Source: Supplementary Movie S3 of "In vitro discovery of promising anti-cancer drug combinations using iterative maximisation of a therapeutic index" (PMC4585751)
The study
The authors use a robot-assisted search, repeated over several rounds, to look for drug combinations that act on colorectal cancer cells more than on reference cells. They then study selected combinations, including their mechanism of action. One consists of 17-AAG (an HSP90 inhibitor), Trichostatin A (a histone deacetylase inhibitor) and Afungin (an antifungal).

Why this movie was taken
It is one of three movies of MelJusoYFP cells (a human melanoma line), treated with the three-drug combination (S1), 17-AAG alone (S2) or bortezomib (S3, this file). Bortezomib is a proteasome inhibitor, probably included for comparison; the main text does not discuss the movies. Single panel: greyscale transmitted light, apparently phase contrast, with green fluorescence overlaid, presumably YFP. The text available does not say what YFP reports; MelJuSo YFP lines are often ubiquitin-YFP reporters of protein degradation, but this is unconfirmed here. Dose is not given. The printed clock runs from day 0, 0:00 to day 2, 22:00, probably about one image per hour. Scale bar 200 µm.

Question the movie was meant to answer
How do the cells' shape, number and green signal behave over about three days with bortezomib?

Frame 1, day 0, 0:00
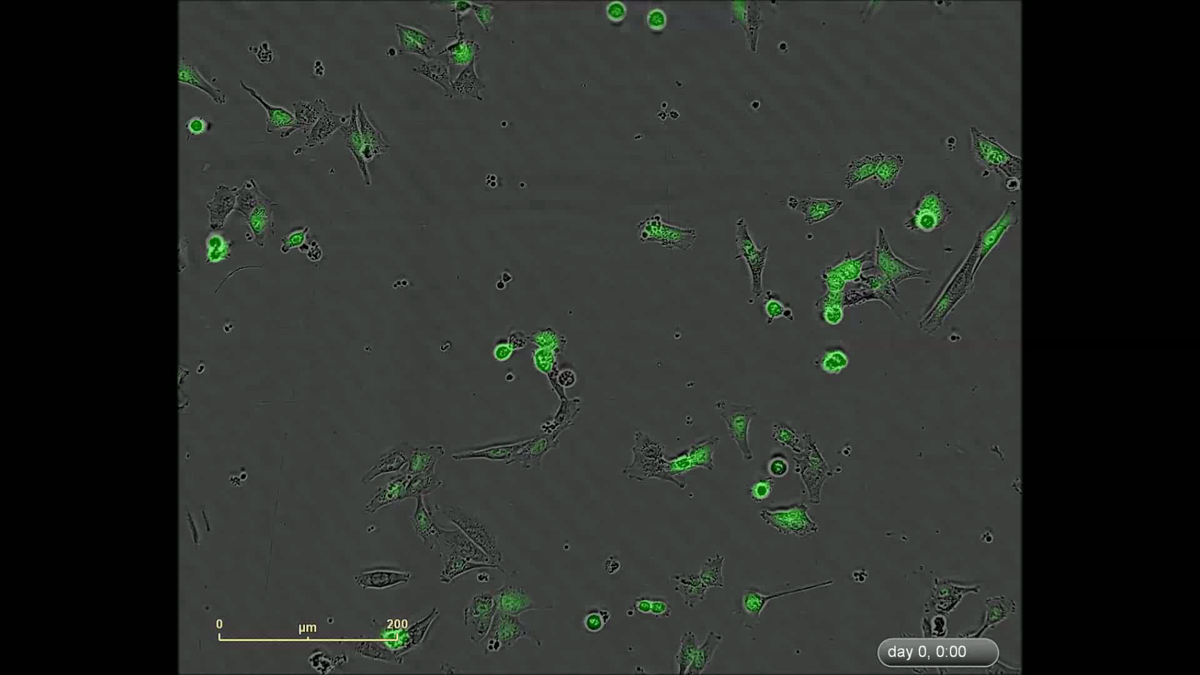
These are human melanoma cells growing on plastic, sparse enough that most have free space around them. Healthy cells of this kind adhere, spread by actin-driven protrusion, crawl, and round up briefly to divide. Throughout, their proteasomes destroy ubiquitin-tagged proteins, including cyclins, pro-death factors and misfolded chains. Bortezomib blocks mainly the chymotrypsin-like site of the proteasome. In other cancer cells this causes proteotoxic stress, cell-cycle arrest and, over many hours, apoptosis, often with NOXA accumulating. A published MelJuSo line carries ubiquitin-G76V-YFP, which is undetectable until the proteasome is inhibited (PMC3507821). If this is that line, which is unconfirmed, blocked cells should brighten before they die.

At clock zero most cells are still attached and spread, as polygons or spindles, and one trails a long thin process, so adhesion and cytoskeleton are largely working. A minority are round; the touching pair of small round cells is probably a recent division, while other round cells could be mitotic, poorly attached or dying. Clusters of small vesicles beside some cells look like apoptotic fragments, suggesting some death already.

YFP varies widely between spread neighbours, implying real differences in expression or turnover. Round cells look brightest partly because they are thicker. Cells of the same line in the two companion movies, under other drugs, are almost all dark at their own clock zero. Bortezomib has therefore probably been acting for some time here, and this frame is not a reliable untreated baseline.

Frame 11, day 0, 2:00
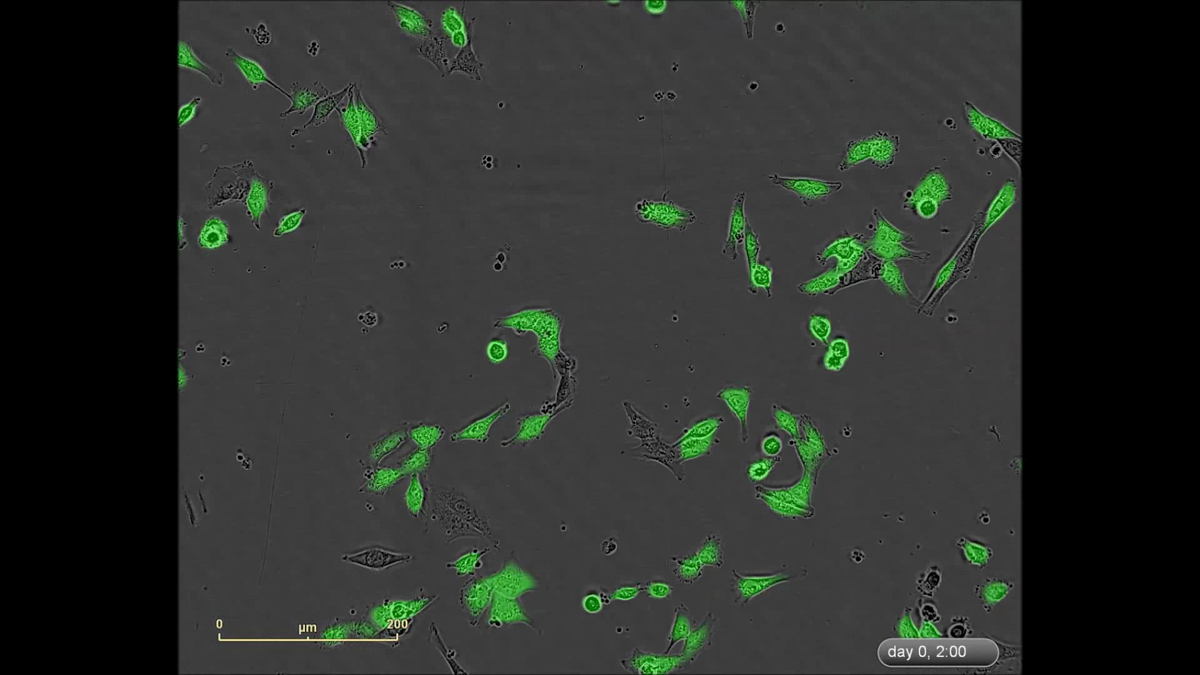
Most of the melanoma cells gain YFP within two hours while still attached and moving. Thin, spread cells that were dim are now strongly labelled throughout, so rounding and thickness cannot explain the rise; the strongly labelled area grows from about 1.4% to 4.9% of the field. If YFP carries a degradation signal, this is what early proteasome block should do: ribosomes keep making the reporter, its destruction stops, and it piles up well before cells die. The companion movies, with the same line and clock but no bortezomib, stay almost dark at two hours, so imaging or handling alone is an unlikely cause, although each movie's display scale is unknown. A few spread cells stay dark, such as the spindle cell and the large flat cell at lower left, and these probably express little or no reporter.

Adhesion and the actin machinery still work. The touching round pair has separated and flattened, supporting a recent division. The cell with the long process has pulled it in and broadened, and several compact cells have spread, so they were probably poorly attached or post-mitotic, not dying. No wave of death is visible yet.

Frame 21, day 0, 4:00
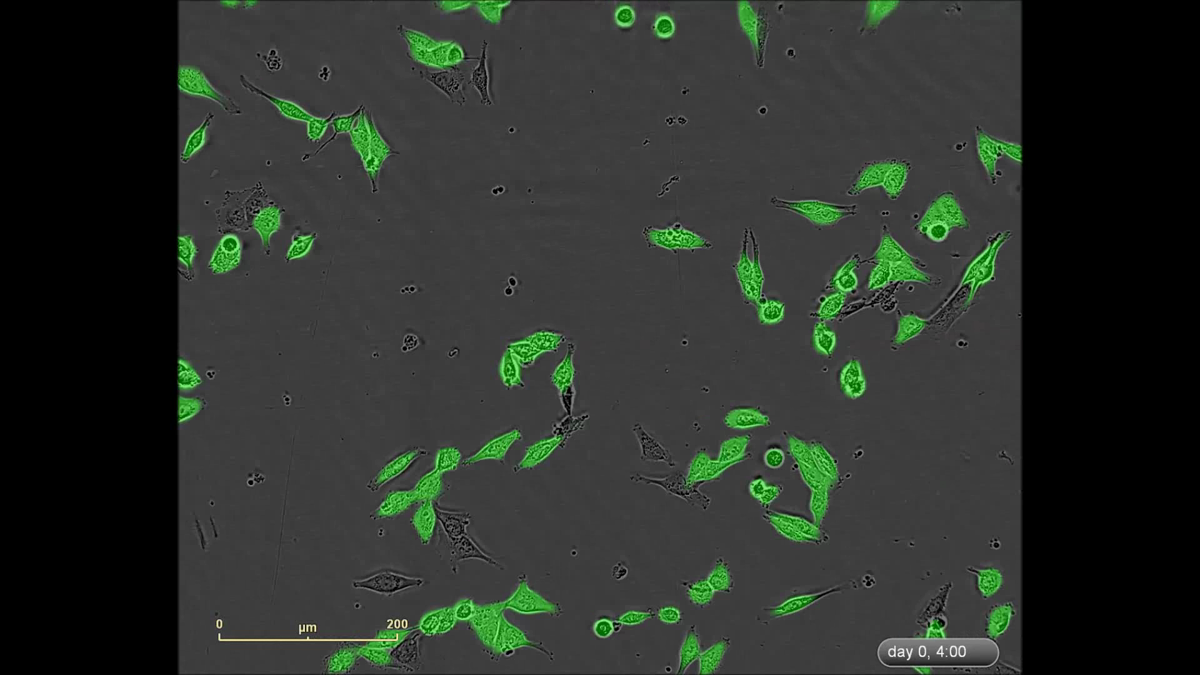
The proteasome block seems to be deepening: YFP keeps rising in cells that still make it. In the chain near the upper left, two cells that were faint or nearly dark are now clearly labelled, as are the weaker cells of the lower-left group. The spindle cell at lower left and several other spread cells remain dark, which fits little or no reporter expression and makes a uniform rise in background an unlikely cause, though not a display rescaling. Expressing cells now look almost equally bright, so the display may be near saturation.

Motility persists. The isolated round cell beside the central arc appears to have attached and spread. In the right-hand cluster, cells pull apart and some become compact, while their unlabelled neighbour narrows to a ragged strip; retraction or early injury could explain this. A few round cells have not flattened. Arrested mitosis is possible, since blocked proteasomes would spare cyclin B and securin, but chromosomes are not visible. There is still no widespread death.

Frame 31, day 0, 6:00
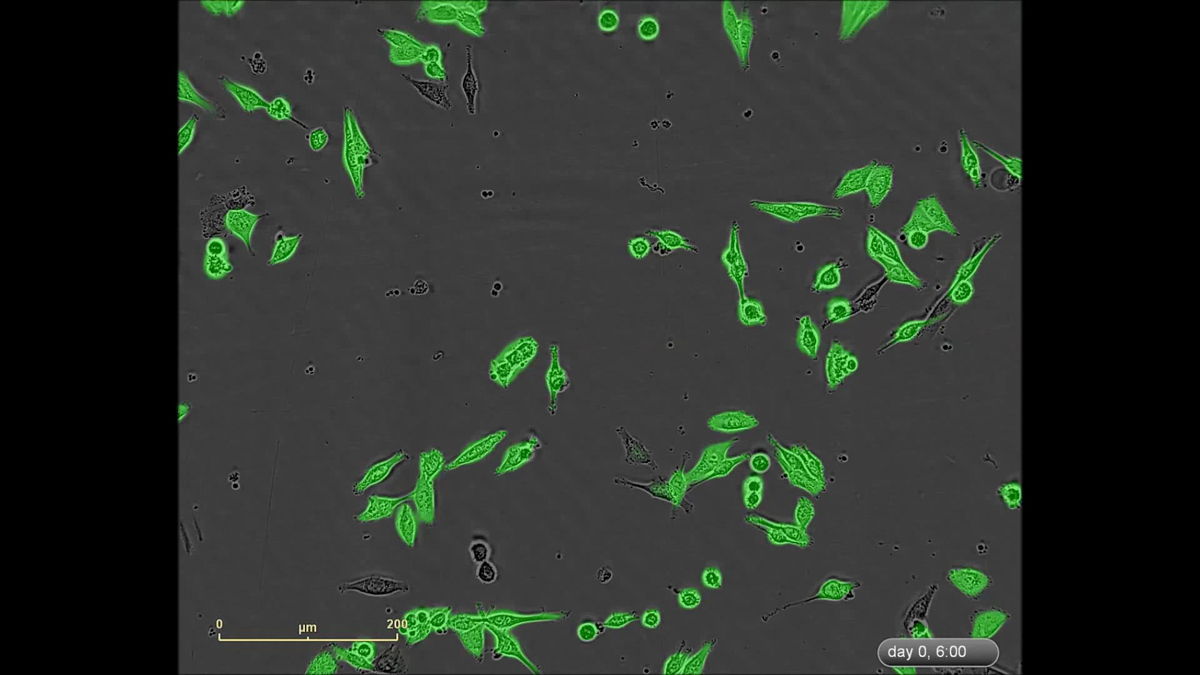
The melanoma cells are starting to lose their spread shape, while YFP in expressing cells rises little further, perhaps because the display is saturating. Several pull in their margins. The spindle near the lower right now has a compact body trailing a thin tail, which suggests contraction with a rear still anchored, and the small attached pair to its left has become two separate spheres. Two flat, unlabelled neighbours in the lower-left group apparently round up together, so rounding does not require visible reporter. Falling adhesion or early apoptosis under proteotoxic stress could explain this, as could mitotic entry in some cells.

At the right margin, where a flat unlabelled cell had been spread, a large, pale, smooth balloon about 30 µm across now stands out. It is probably a swollen, dying cell, and so an early sign of death.

Round cells seen at four hours, including the isolated pair at the top, remain round, which fits mitotic arrest but also failed attachment. A touching round doublet in the lower-right cluster could be dividing, so a complete cell-cycle block is not shown. The unlabelled strip in the right-hand cluster survives as a compact spindle, favouring retraction over injury. Most cells still adhere, with no mass death.

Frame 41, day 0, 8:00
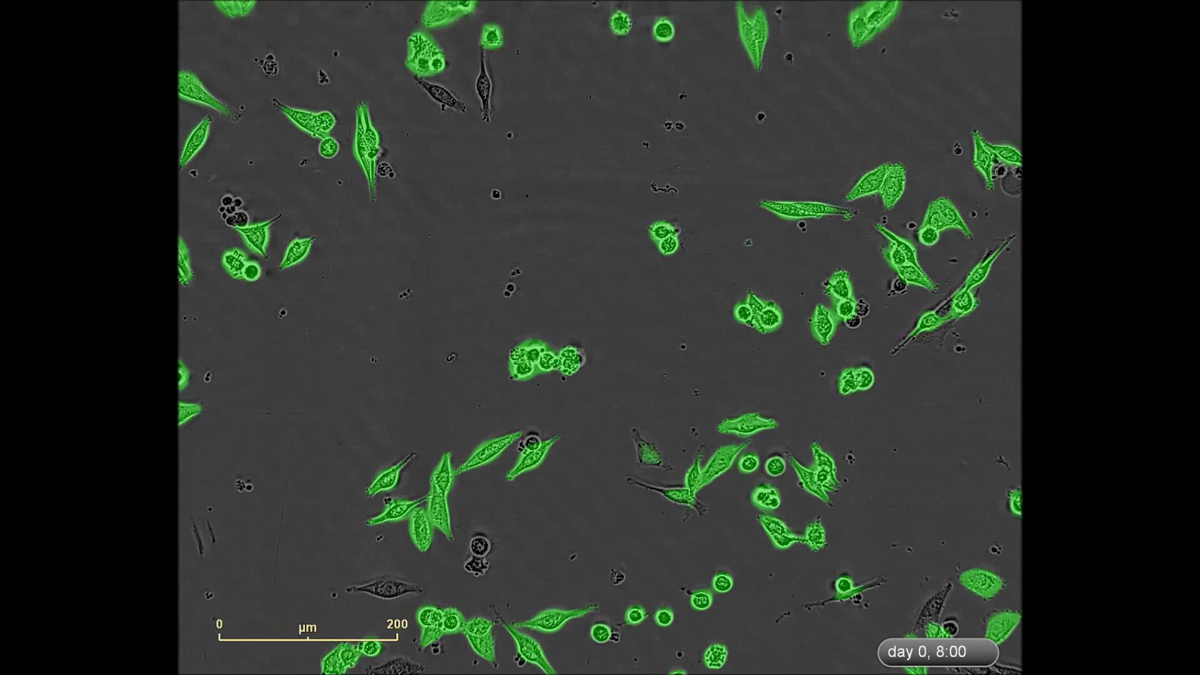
Proteotoxic stress is now turning contraction into cell death in a minority of cells. The unlabelled strip in the right-hand cluster has gone, and dark blebbed spheres lie close by. It probably rounded up and fragmented, so my reading of harmless retraction was likely wrong. The two overlapping flat, granular unlabelled cells at the left have likewise become a clump of dark spheres, and one of the lower-left unlabelled pair is breaking into lobes. This is typical of apoptosis, where caspase-activated ROCK drives actomyosin blebbing, though no caspase marker confirms it. Death therefore doesn't require visible YFP.

Labelled cells are rounding too: the long pair joined by a thin neck has collapsed into a compact group, and the central cells have become a lobed clump. One of the two long-round cells at the top now has a rough, blebbed margin, suggesting death after failed attachment or stalled mitosis. One dim cell near the centre gains YFP, so reporter may still be accumulating. Many cells remain spread, so the response is asynchronous.

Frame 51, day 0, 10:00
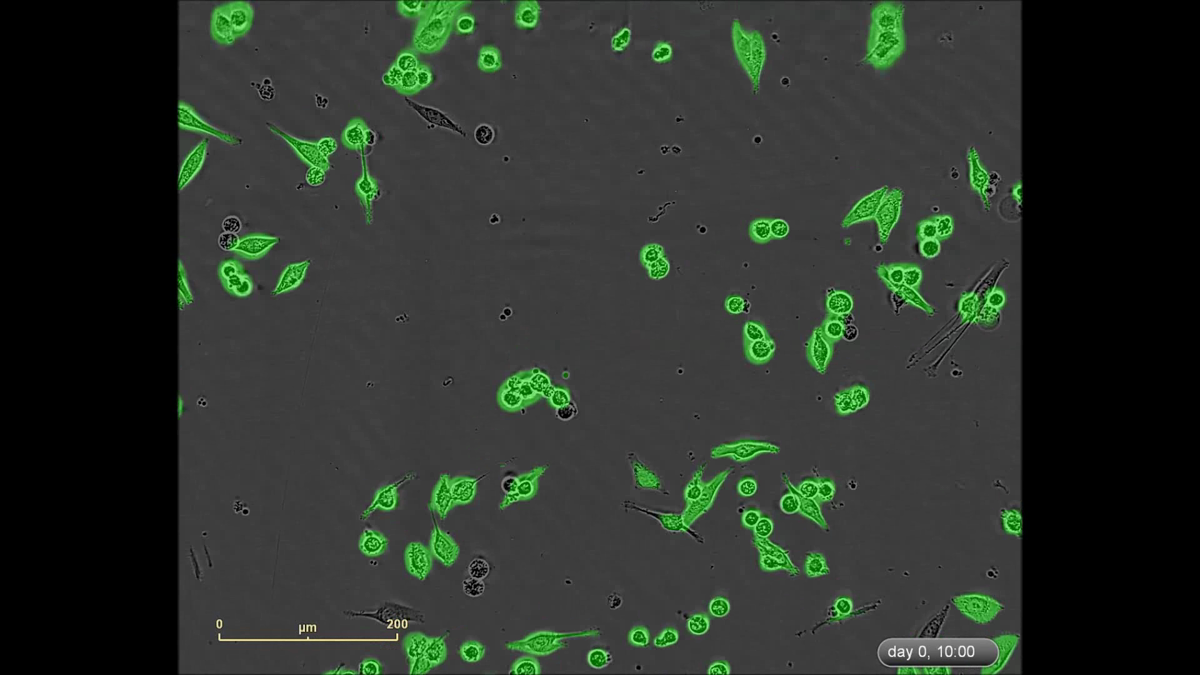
Loss of cell shape now spreads across the melanoma population, fitting proteotoxic stress that overwhelms adhesion at different times in different cells. In the right-hand cluster, elongated labelled cells have rounded. The long unlabelled strands beside them probably belong to the flat unlabelled cell that lay between them at four hours and has now narrowed, still anchored to the plastic. One upper unlabelled spindle is now a sphere while its neighbour stays spread, and much of the lower-left chain has shortened.

The two long-round cells at the top have shrunk into irregular remnants, strengthening the case for apoptosis. They keep YFP, so their membranes have probably not leaked much.

The lone labelled spindle above centre-right has become a touching round pair, which could be division, so a complete cell-cycle block remains unproven. The dark clumps at left and lower left are now paired spheres. Two flat cells stood at each of these places before, so these are probably the same cells, not daughters, with their blebbing subsided; whether they are already dead is not yet clear.

The dim central cell brightens further, supporting continuing reporter accumulation. Many cells remain spread.

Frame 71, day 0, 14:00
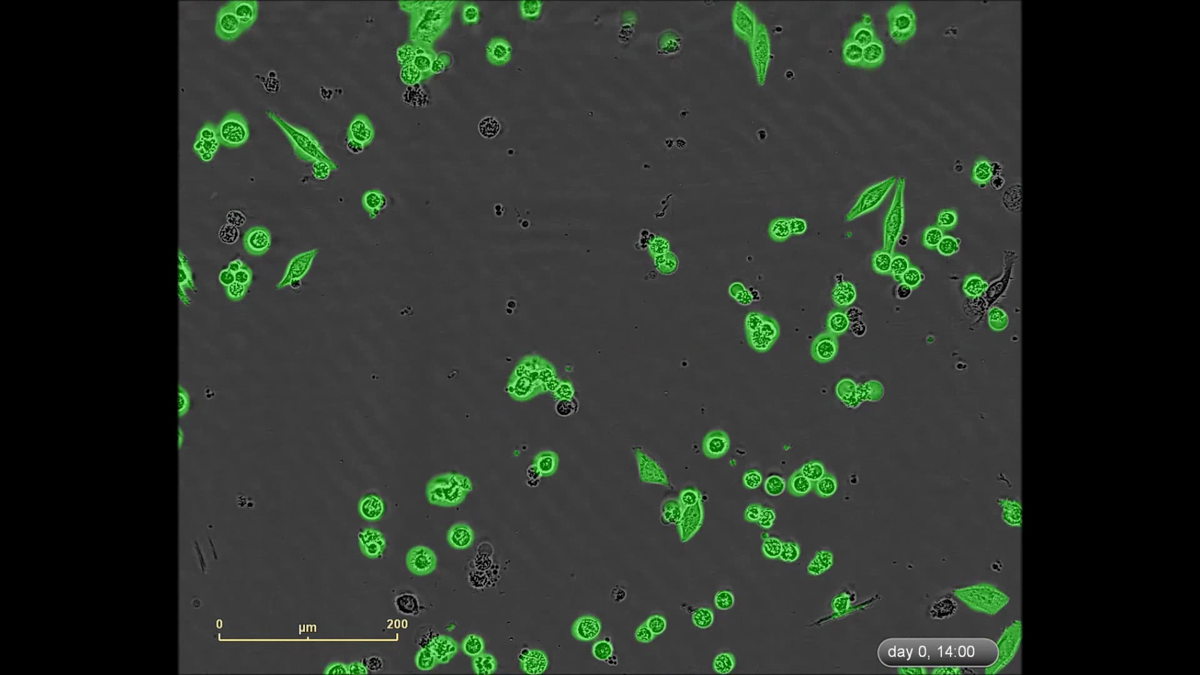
Most of the melanoma population has now lost spread adhesion, and some cells pass from rounding into late death. Labelled cells that were flat or spindle-shaped at ten hours have become spheres, including the spindle above the lower-central group and its neighbouring cluster, which round up only after twelve hours. Falling focal adhesion under proteotoxic stress is probable, though mitotic arrest may contribute.

The two shrunken remnants at the top bulge smooth, YFP-filled balloons beside granular bodies by twelve hours. By fourteen one body is dark with a fading balloon and the other has dimmed, suggesting their membranes now leak (secondary necrosis), though loss of focus could contribute. The lobed pair right of centre also grows smooth balloons that still hold YFP, so swelling comes before loss of contents there. Unlabelled spindles become dark, granular masses, and the lower-left pair fragments, restoring the apoptosis reading there.

At the right, the unlabelled cell draws in its long strands but stays attached. The possible daughters above centre-right never respread. A few labelled cells remain elongated, so sensitivity still varies.

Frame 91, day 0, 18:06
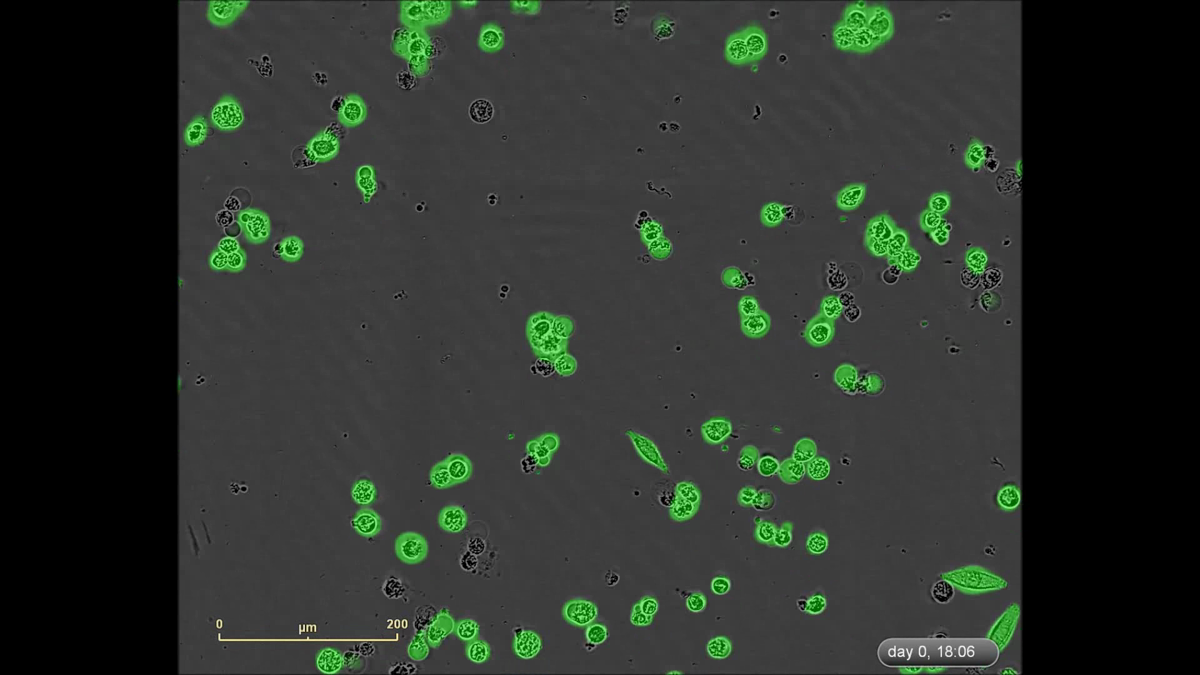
Death now moves into a lytic stage in more melanoma cells while nearly all remaining spread cells lose adhesion. The top pair of spindles and the unlabelled cell at the right margin round up by sixteen hours; the long spindle at upper right and the one at upper left follow by eighteen.

In several rounded cells, smooth balloons swell beside a granular body. Those that still hold YFP are probably fluid-filled blebs, with organelles left behind. One such cell right of centre then goes dark within about two hours, leaving a granular remnant and a pale ghost. One of the possible daughters above centre-right ends the same way. This probably reflects membrane rupture after apoptosis, though primary necrosis is possible without a caspase or dye marker, and it strengthens the earlier leakage reading.

One round cell above the lower-right chain lobes, then compacts again: dynamic blebbing or an abortive division. Three labelled spindles remain, two of them narrowed, so sensitivity still varies.

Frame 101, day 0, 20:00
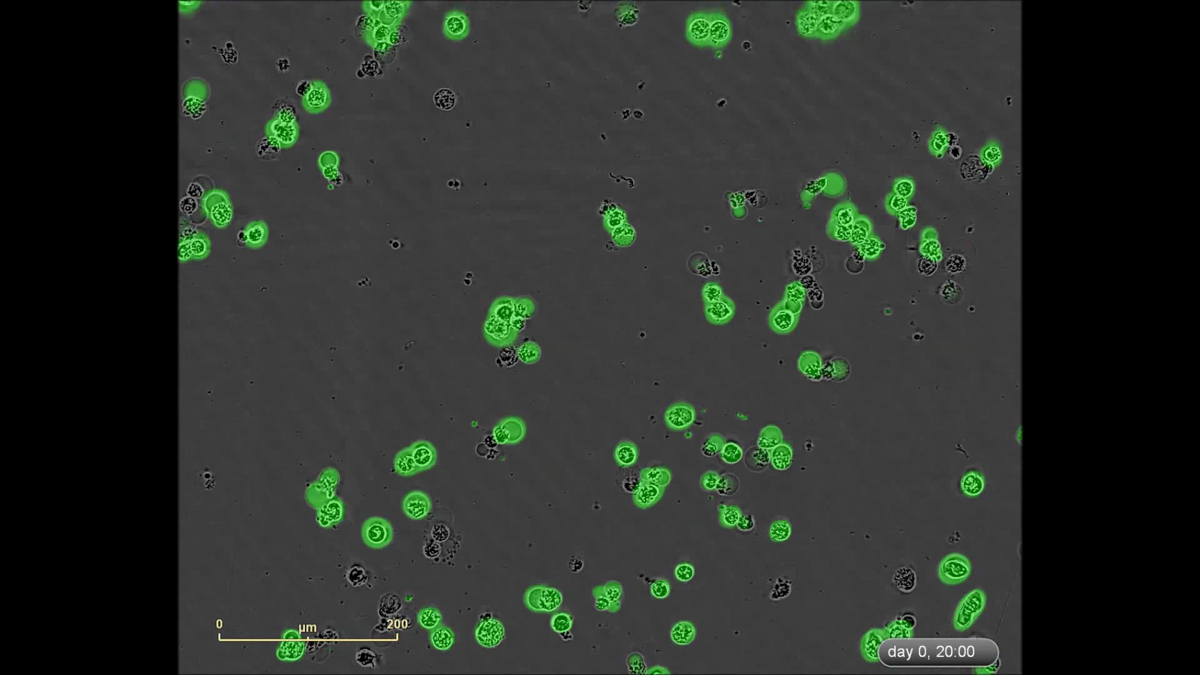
The last clearly spindle-shaped melanoma cells in view now give way, so they were delayed rather than resistant. The labelled spindle below centre is a compact sphere by twenty hours, and the two near the lower right have shortened into ovals. Their YFP stays bright, so loss of adhesion still precedes loss of cell contents.

Cells that rounded earlier move on into ballooning and probable rupture. A cell near the left margin separates into a dark granular body and a smooth balloon that keeps YFP. This fits soluble reporter filling a fluid bleb while condensed organelles stay behind. The oval cell at upper right also balloons. Elsewhere, one member of the lower-right cluster and one of the adjacent pair below it lose most of their YFP, the former leaving a pale ghost. Bright neighbours argue against bleaching or a display change, so membrane leakage is more likely. Many round cells still hold YFP, so rupture remains asynchronous.

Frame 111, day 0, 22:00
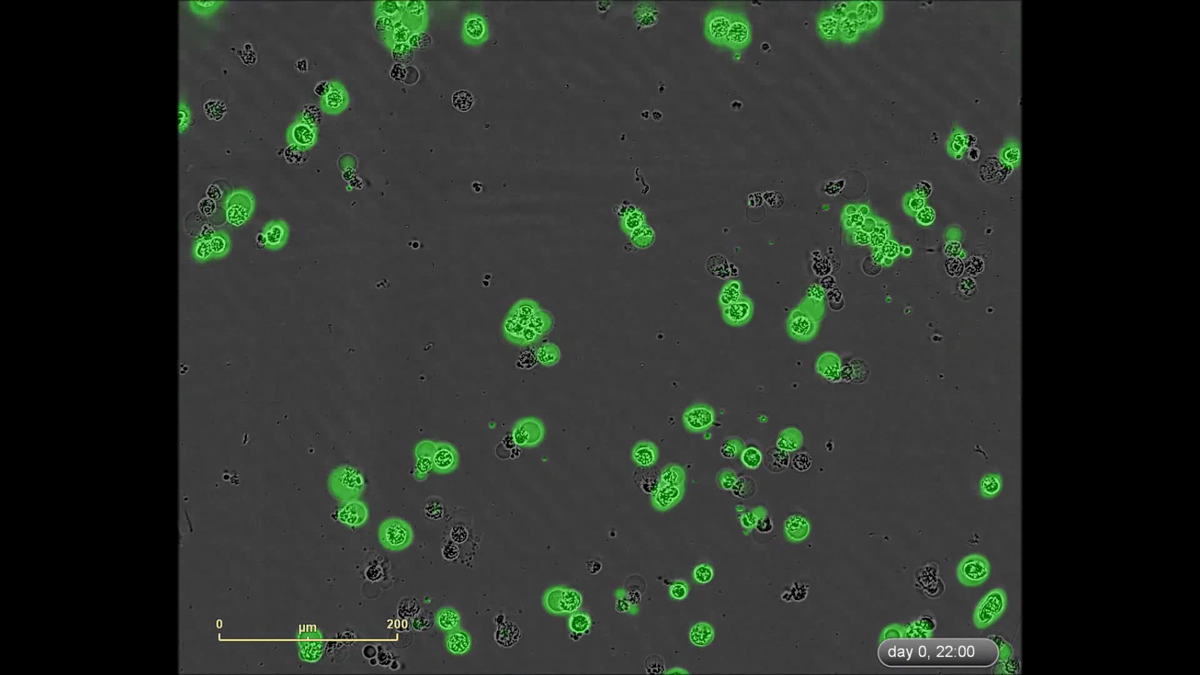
Membrane failure now dominates in this melanoma population: many more rounded cells lose their YFP, cell by cell, while neighbours stay bright. The oval cell at upper right, which ballooned earlier, has become a dark granular body beside a pale, intact-looking balloon of similar size. Its soluble reporter probably leaked through a permeabilised membrane without the balloon collapsing, so "leakage" describes this cell better than bursting. The balloon cell near the left margin has also gone dark, supporting ballooning as a step before content loss.

Two round labelled cells at lower left also became dark granular spheres without a balloon at either time point. A brief balloon may have been missed between samples, or this step may not be obligatory. In other cells, caspase-cleaved gasdermin E can drive such secondary necrosis, but nothing here tests that.

Meanwhile, two lower-left groups develop new YFP-filled balloons, and a lower-right cell fragments. The late-rounding ovals stay bright, fitting their delayed course.

